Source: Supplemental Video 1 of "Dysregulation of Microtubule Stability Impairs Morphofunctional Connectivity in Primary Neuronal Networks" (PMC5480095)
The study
The authors grow networks of primary hippocampal neurons from E18 C57Bl6 mouse embryos and disturb microtubules with drugs or by overexpressing the microtubule-binding protein Tau, then measure neurites, synapses and calcium activity.

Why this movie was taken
It belongs to the Tau seeding model. Neurons overexpress human 4-repeat Tau with the P301L mutation, fused to eGFP (neuron-specific AAV; in the paper's protocol added at 3 days in vitro, DIV). K18 fibrils, pre-formed from truncated P301L Tau, were added from 6 DIV as seeds. Filming ran from 16 to 19 DIV. The image is greyscale; the channel is not stated but is presumably Tau-P301L-eGFP. Top: whole field with a white box; bottom: apparently the boxed area enlarged. The printed clock runs from 00:00:00 to 62:00:00 (read as hours), 32 frames, so about 2 h apart. Scale bar 20 µm (top panel).

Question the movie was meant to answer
How does the distribution of the labelled Tau in and around the neurons behave over about two and a half days after seeding?

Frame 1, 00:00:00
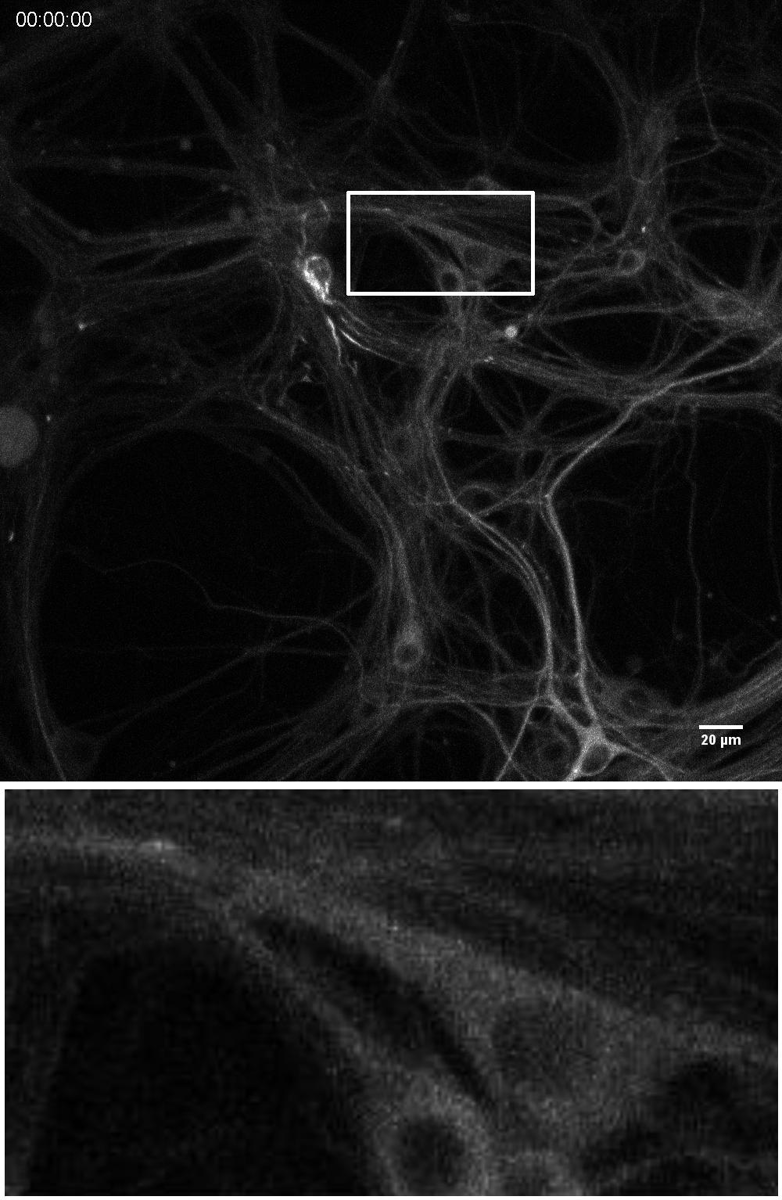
These are hippocampal neurons at 16 DIV, their somata linked by thick bundles of axons and dendrites. Tau normally binds along microtubules, exchanging quickly between lattice and cytosol. The P301L mutation weakens that binding and makes the repeat region prone to β-sheet stacking. K18 fibrils are that repeat region already stacked, so a seed that enters a neuron can template the cell's own Tau-P301L-eGFP into aggregates. The movie asks where such conversion appears, and whether it spreads within and between cells.

Ten days after seeding began, the network is mixed. In most neurons Tau is still smoothly distributed, filling neurites and perikarya and leaving nuclei dark, as expected for soluble and microtubule-bound protein. One strongly labelled neuron is equally smooth, so high expression alone need not mean aggregation. Another differs sharply: its soma holds intense, tangled Tau around a dark nucleus, and bright, wavy threads lie in the processes beside it. This is probably aggregated Tau, though fluorescence alone cannot show that it is fibrillar. In the enlarged area, two neurons have faint, even Tau, with only a small bright spot in a neurite leading away from them. That spot could be an early aggregate, a varicosity or a crossing process, and its fate will help distinguish these.

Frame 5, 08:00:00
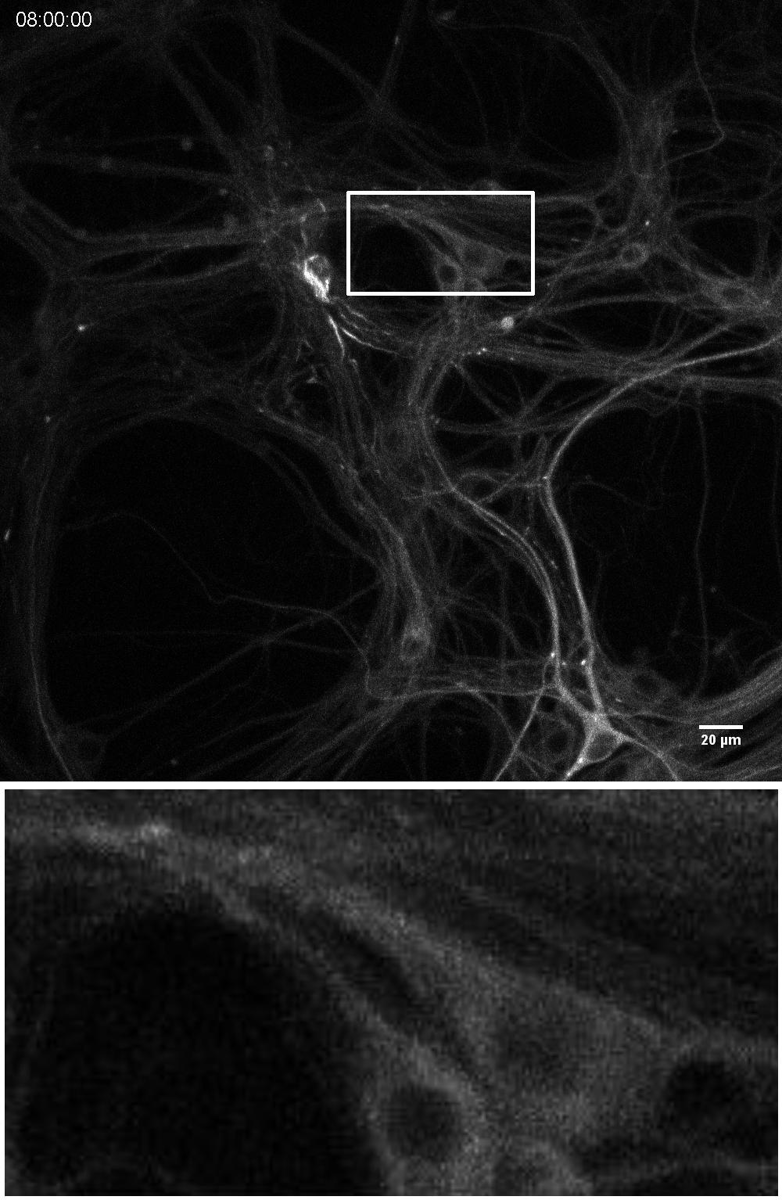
Tau conversion remains confined over these eight hours: the neuron with tangled Tau keeps its perinuclear mass and neighbouring threads and brightens by about a tenth, while the two enlarged neurons still hold faint, even Tau around dark nuclei. Material that keeps its form this long fits a stable assembly better than Tau exchanging freely with the cytosol, though only photobleaching recovery would test that. Having aggregated Tau a few cell widths away has not visibly changed the enlarged pair.

Their neurite spot stays at about the same place along the process without clearly growing. That argues against moving cargo, but a fixed varicosity or a small, stalled aggregate remains possible.

Three compact puncta are brightening beside the strongly labelled neuron's proximal dendrites. One is faint at the start, all three are visible by about four hours, and they persist at eight. One sits in the gap between the two dendrites, so they probably belong to fine axons crossing there rather than to the strongly labelled neuron. They may be local Tau aggregates, but Tau in lysosomes or in boutons could look the same. The neuron's own soma and dendrites stay smooth.

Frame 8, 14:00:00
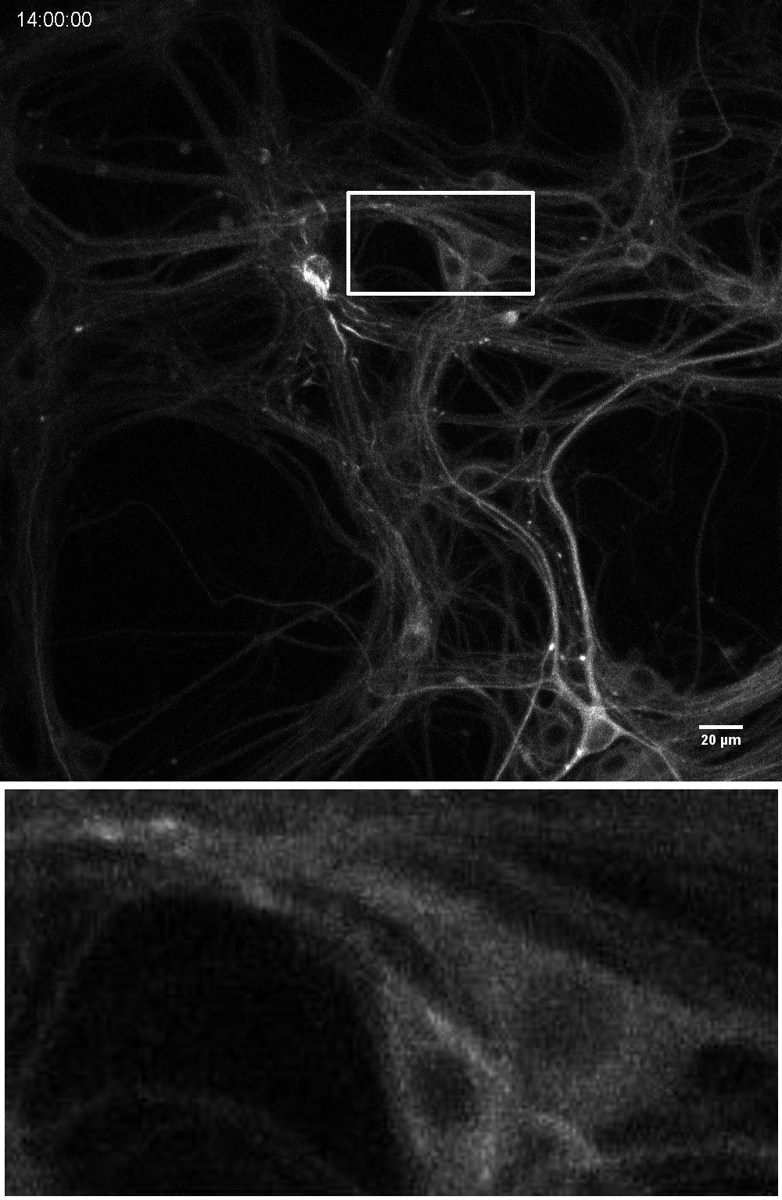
The smaller neuron of the enlarged pair is now concentrating Tau on one side of its soma. By 10 h, a brighter patch lies beside its nucleus, on the flank facing its larger neighbour. By 12–14 h it has become a distinct streak running into the neurite base, while the nucleus stays dark. Because it persists and sharpens over several hours, this is probably early assembly of Tau-P301L. Tau on a tight microtubule bundle, or a neurite crossing the soma, could look similar.

The neurite spot has gained a bright companion, evident from 10 h, and a third, weaker concentration appears nearer the soma by 12 h. Several separate accumulations suit multiple local seeding sites, though varicosities remain possible, and no spot is seen travelling into the soma.

The larger neighbour's perikaryon stays even despite contact, so any conversion is proceeding cell by cell. The already tangled neuron goes on gaining Tau, now about a fifth brighter than at the start, so its mass is still recruiting rather than finished. The puncta beside the strongly labelled neuron also enlarge and brighten.

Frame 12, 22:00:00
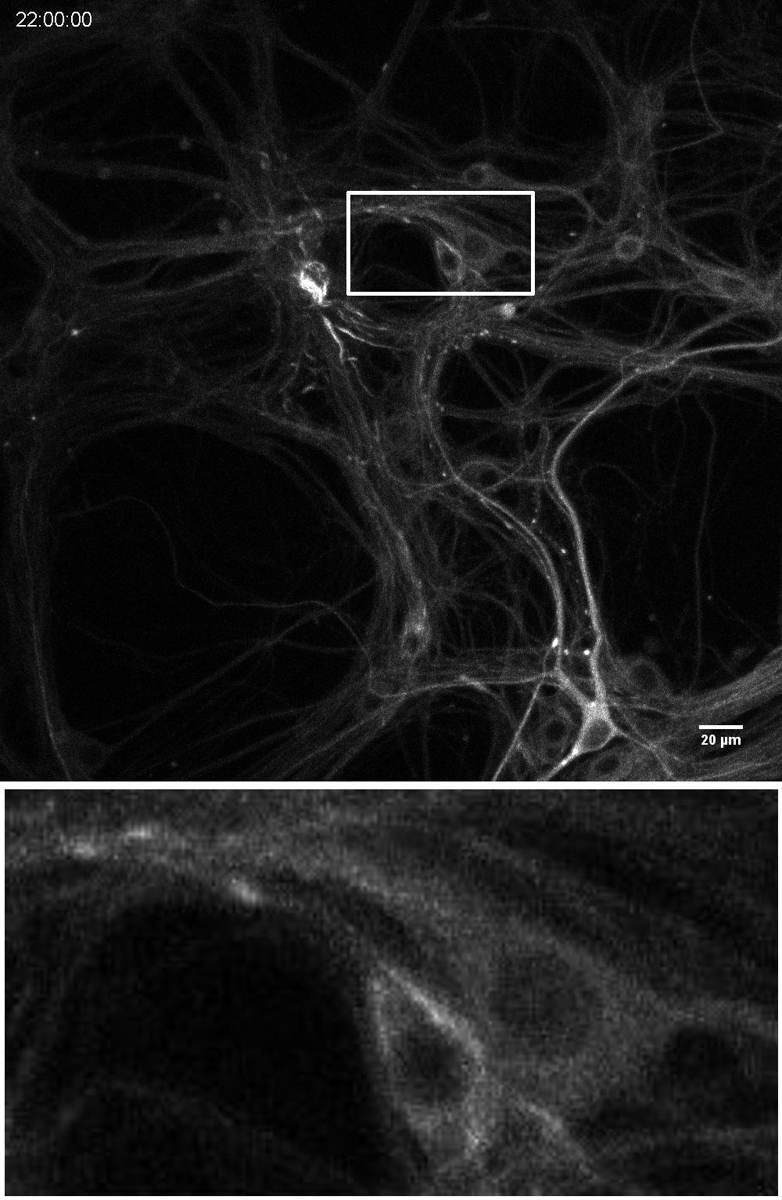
The smaller neuron of the enlarged pair is extending its Tau accumulation from one flank around much of its soma. The streak lengthens to the apex by 16–18 h. By 20 h a thinner line runs back down the opposite side, so Tau now borders the perinuclear cytoplasm in a V while the nucleus stays dark. This stepwise spread fits templated growth, with soluble Tau-P301L joining existing assemblies and long fibrils bending around the nucleus, though a peripheral microtubule bundle is not excluded. The larger neighbour gains no comparable streak.

A neuron well away from the pair is starting a similar change. Its Tau, nearly even at 0 h, gathers by 18–22 h into bright patches in the cytoplasm between its nucleus and main process, so conversion is beginning in a second place during filming.

In the neurite of the pair, the third concentration becomes a compact spot by 16 h and persists. All three spots keep their spacing and shift only slightly, along with the somata, which suggests anchored deposits rather than transported cargo. The tangled neuron keeps its threads and its mass grows brighter.

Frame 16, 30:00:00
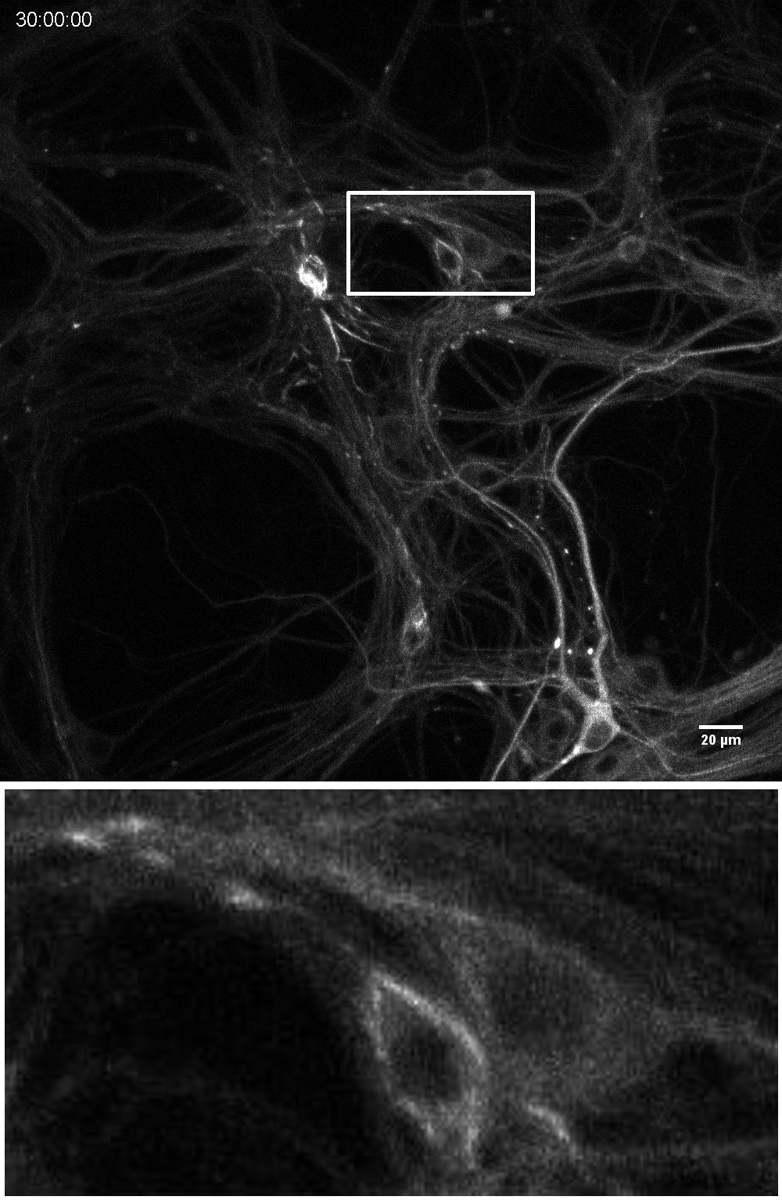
The smaller neuron of the enlarged pair is closing its Tau accumulation into a nearly complete perinuclear rim. The thin arm of the V brightens and becomes more continuous by 28–30 h, and both arms now reach the base of the soma around a still-dark nucleus. The original flank remains strongest. This order fits continued recruitment of Tau-P301L onto assemblies that began on one side, confined to the cytoplasm. The field stays equally sharp, so a general focus change does not explain it. The larger neighbour still forms no rim, but a thin line of Tau becomes traceable along its outer flank at 30 h, too new to tell an assembly from a crossing neurite.

In the neurite, a fourth, weaker deposit emerges between the existing spots by 26 h and persists. New deposits keep appearing while the older ones stay put, which favours local nucleation or growth over transport from one source. A short streak between the lower ends of the paired somata also sharpens, but its owner is unclear.

The distant neuron now holds a dense patch beside its nucleus that extends into its process. The tangled neuron's mass also brightens further, while the strongly labelled neuron's soma stays smooth.

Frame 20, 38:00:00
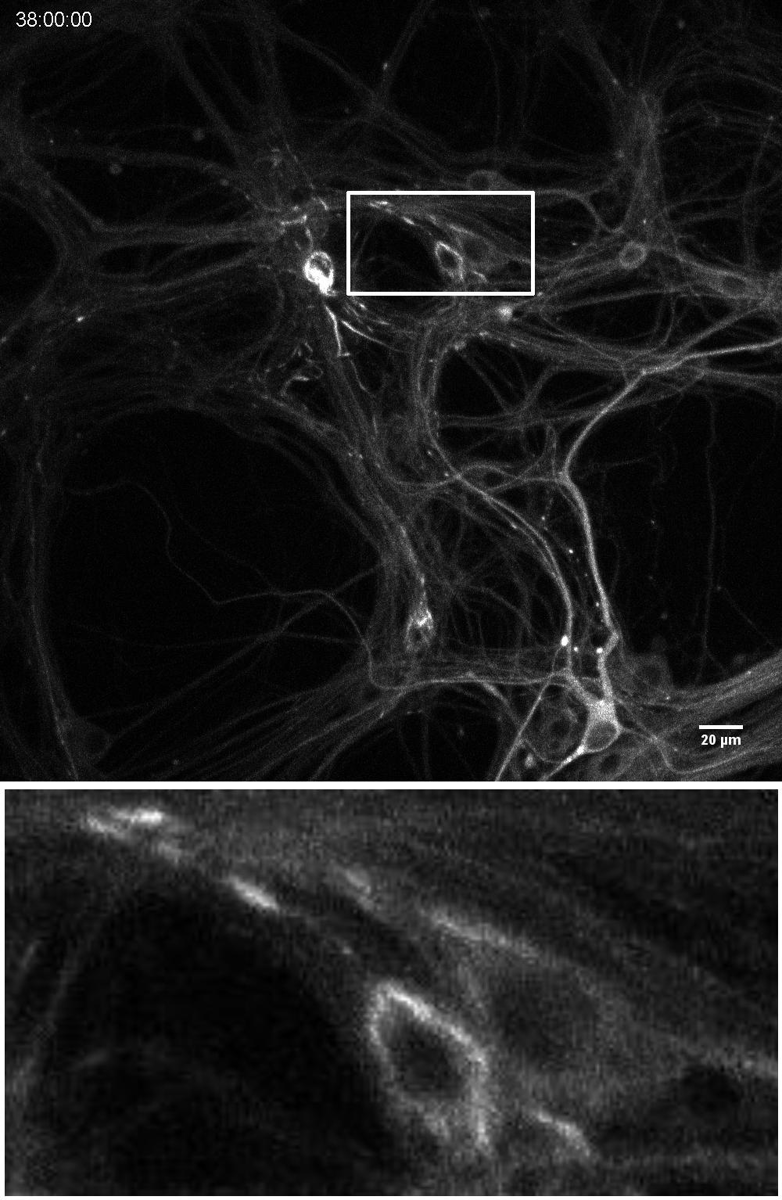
The larger neuron of the enlarged pair may now be starting its own Tau conversion. The faint line along its outer flank, opposite the smaller neuron, holds through 34 h and then strengthens. By 36–38 h it has resolved into a streak beside the soma and a separate spot in the process beyond, with dimmer cytoplasm between. Such patchiness fits soluble Tau-P301L being drawn into local assemblies, much as the smaller neuron began, about 20 h later. A delay like this could reflect seed passage between cells or simply slower conversion of seeds taken up earlier; the movie cannot separate these, and a crossing neurite could also carry the streak.

In the smaller neuron, the rim persists and its initially weaker arm thickens and brightens. The neurite deposit nearest the soma lengthens into a rod along the neurite axis by 36–38 h, as expected if Tau adds to filaments aligned with the process. The distant neuron's patch spreads around its nucleus and the tangled neuron's mass enlarges. The strongly labelled neuron keeps a smooth soma, so abundant Tau alone still has not produced a perinuclear tangle.

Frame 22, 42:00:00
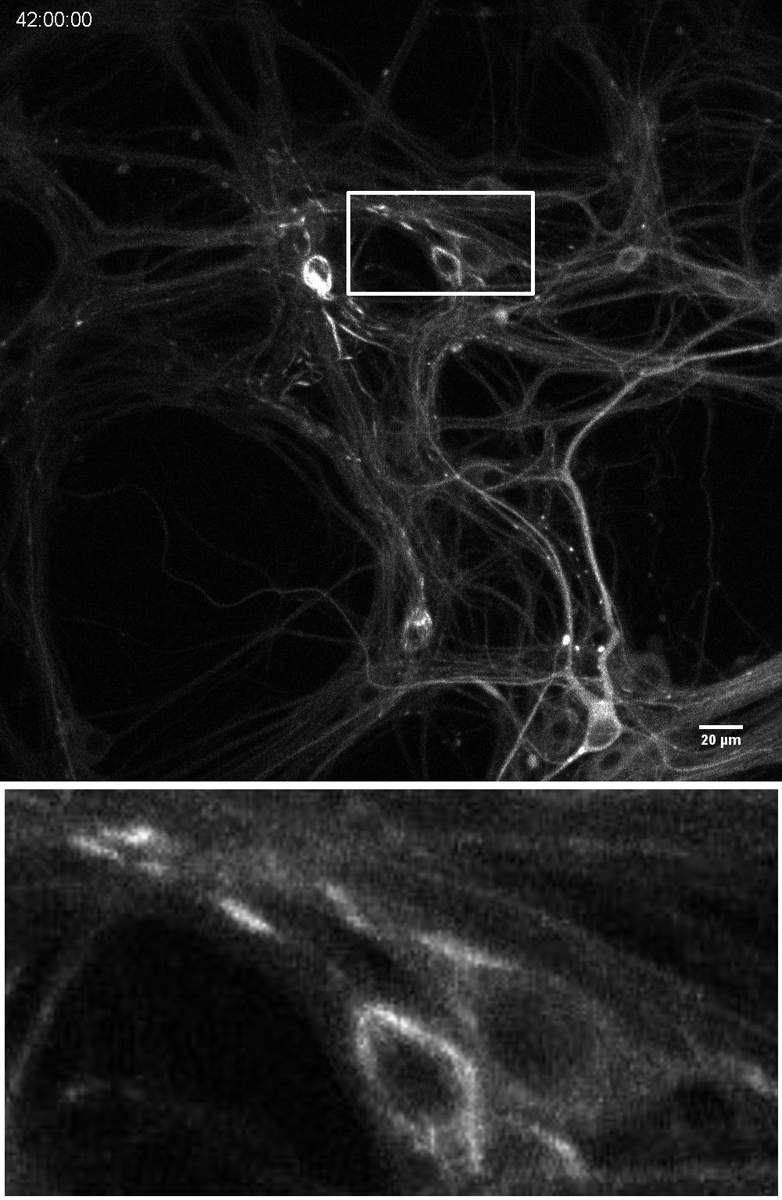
The larger neuron of the enlarged pair is consolidating its Tau accumulations, which strengthens the case for conversion there. The outer-flank streak becomes brighter and better defined by 42 h, and the separate spot in the process beyond it stretches into a rod at 40–42 h, pointing along the process. Growth along the process axis is what filaments recruiting Tau-P301L in a narrow neurite would give, and it repeats what the smaller neuron's deposit did earlier. A faint line also appears to descend from the streak along the flank facing the smaller neuron, possibly a second arm, but it is too weak to call a rim. The nucleus stays dark.

The smaller neuron's rim and neurite rods persist, shifting slightly together with the soma, so they remain anchored. The tangled neuron and the puncta beside the strongly labelled neuron change little over these four hours. The distant neuron still adds to its patchy perinuclear Tau, so accumulation is not limited to the tangled neuron and its neighbours.

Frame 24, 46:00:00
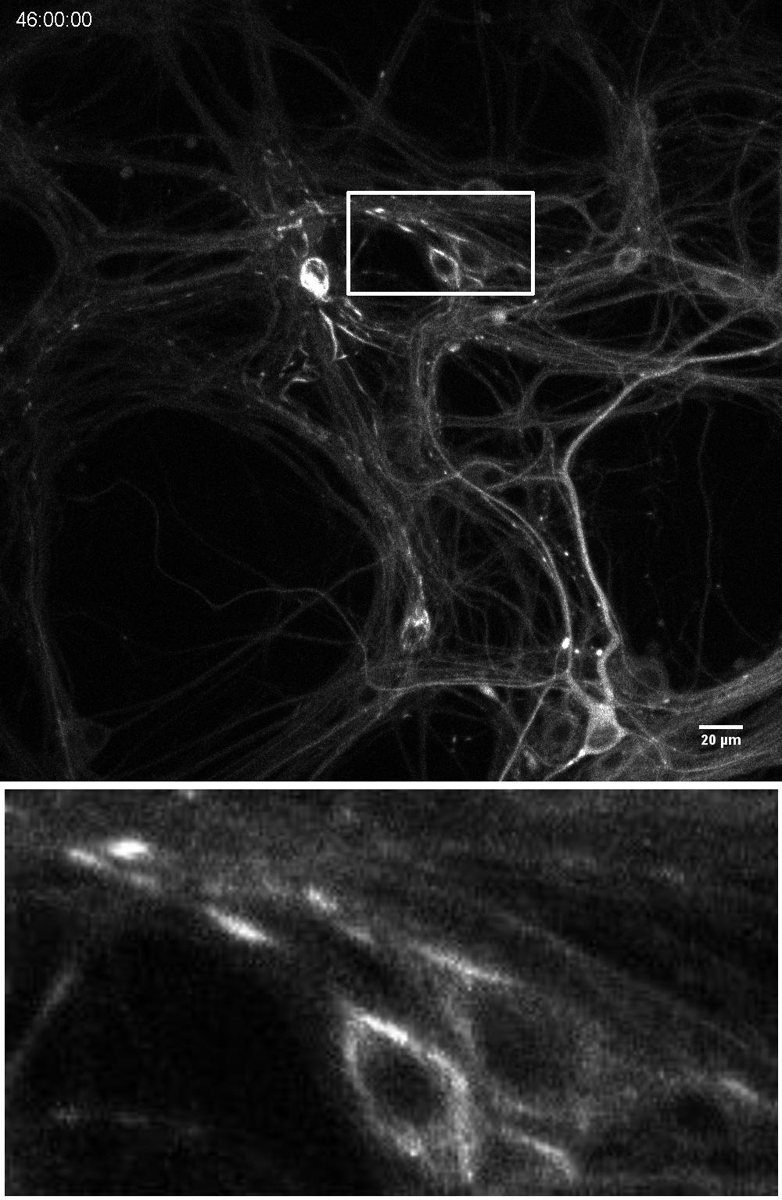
The larger neuron of the enlarged pair is keeping its Tau accumulations, but this interval shows more persistence than growth. Its outer-flank streak looks broken at 44 h and returns as a long, thin line at 46 h. Its return at the same place fits a stable assembly moving slightly through the optical section. The faint line on the flank facing the smaller neuron is present in all three frames, and by 46 h weak Tau also outlines part of the soma base. This may be an early perinuclear network, still far dimmer than the smaller neuron's rim. The rod in the process beyond now looks like a bright spot with a dimmer tail, so simple elongation is not assured.

Fine axons on the far side of the tangled neuron are also changing. Smooth at 38 h, they now carry rows of bright rods and beads that stay put from 44 to 46 h. Rods aligned with the axon fit local assembly of Tau-P301L, though axonal beading could look similar.

The smaller neuron's rim and neurite deposits move slightly with the soma and do not disperse. The tangled and distant neurons also keep their Tau, with no sign that any cell is clearing it.

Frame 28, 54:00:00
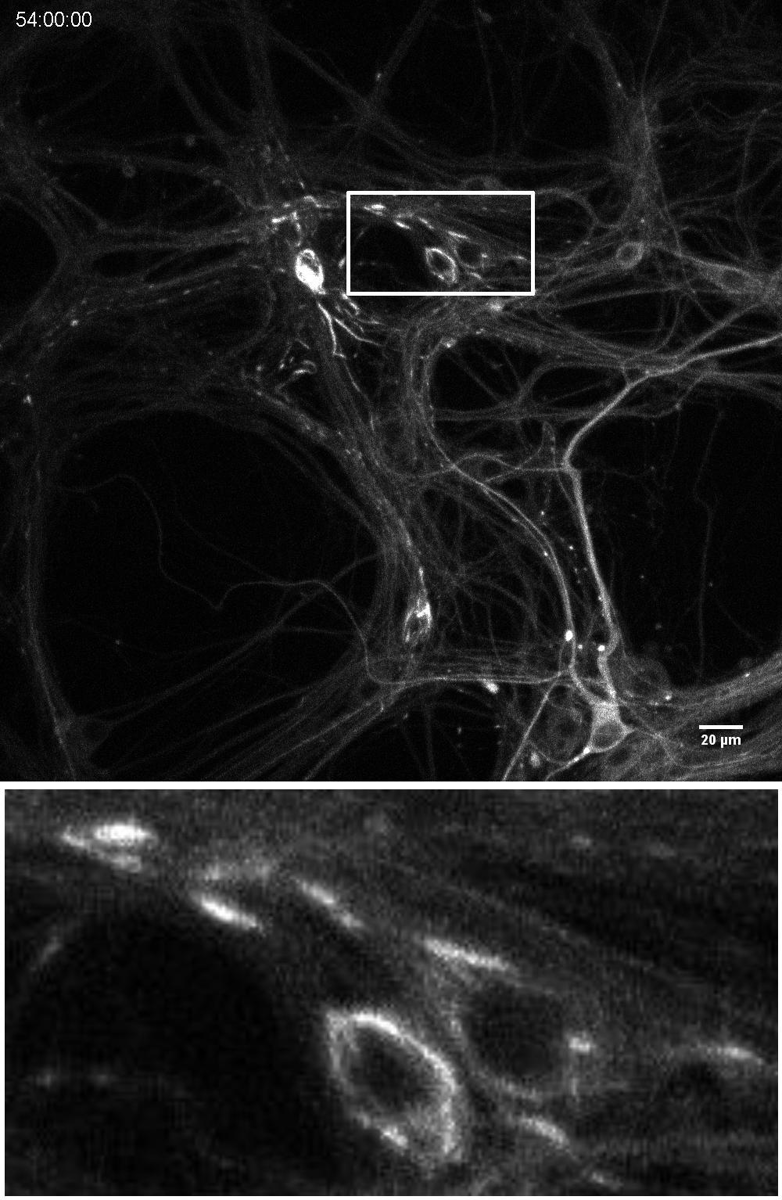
The smaller neuron of the enlarged pair is completing its perinuclear Tau ring. Between 50 and 54 h the pointed apex rounds off and the base fills in, so a nearly continuous band now encircles the still-dark nucleus. Long assemblies that bend and join around the nucleus as they recruit Tau-P301L would give this shape, though soma rotation or a slight focus change could contribute to the rounding.

The larger neuron's thin Tau outline becomes easier to trace by 52-54 h, supporting an early perinuclear network. A bright spot appears on the side of its soma away from the smaller neuron at 54 h, but one frame cannot separate a new deposit from a process coming into focus. Its outer-flank streak persists.

In the neurites, a weak patch beside an existing rod strengthens by 52-54 h, probably further local accumulation, while older deposits stay anchored. The tangled neuron's soma shifts and looks narrower but keeps its Tau, and the strongly labelled neuron's soma remains smooth.

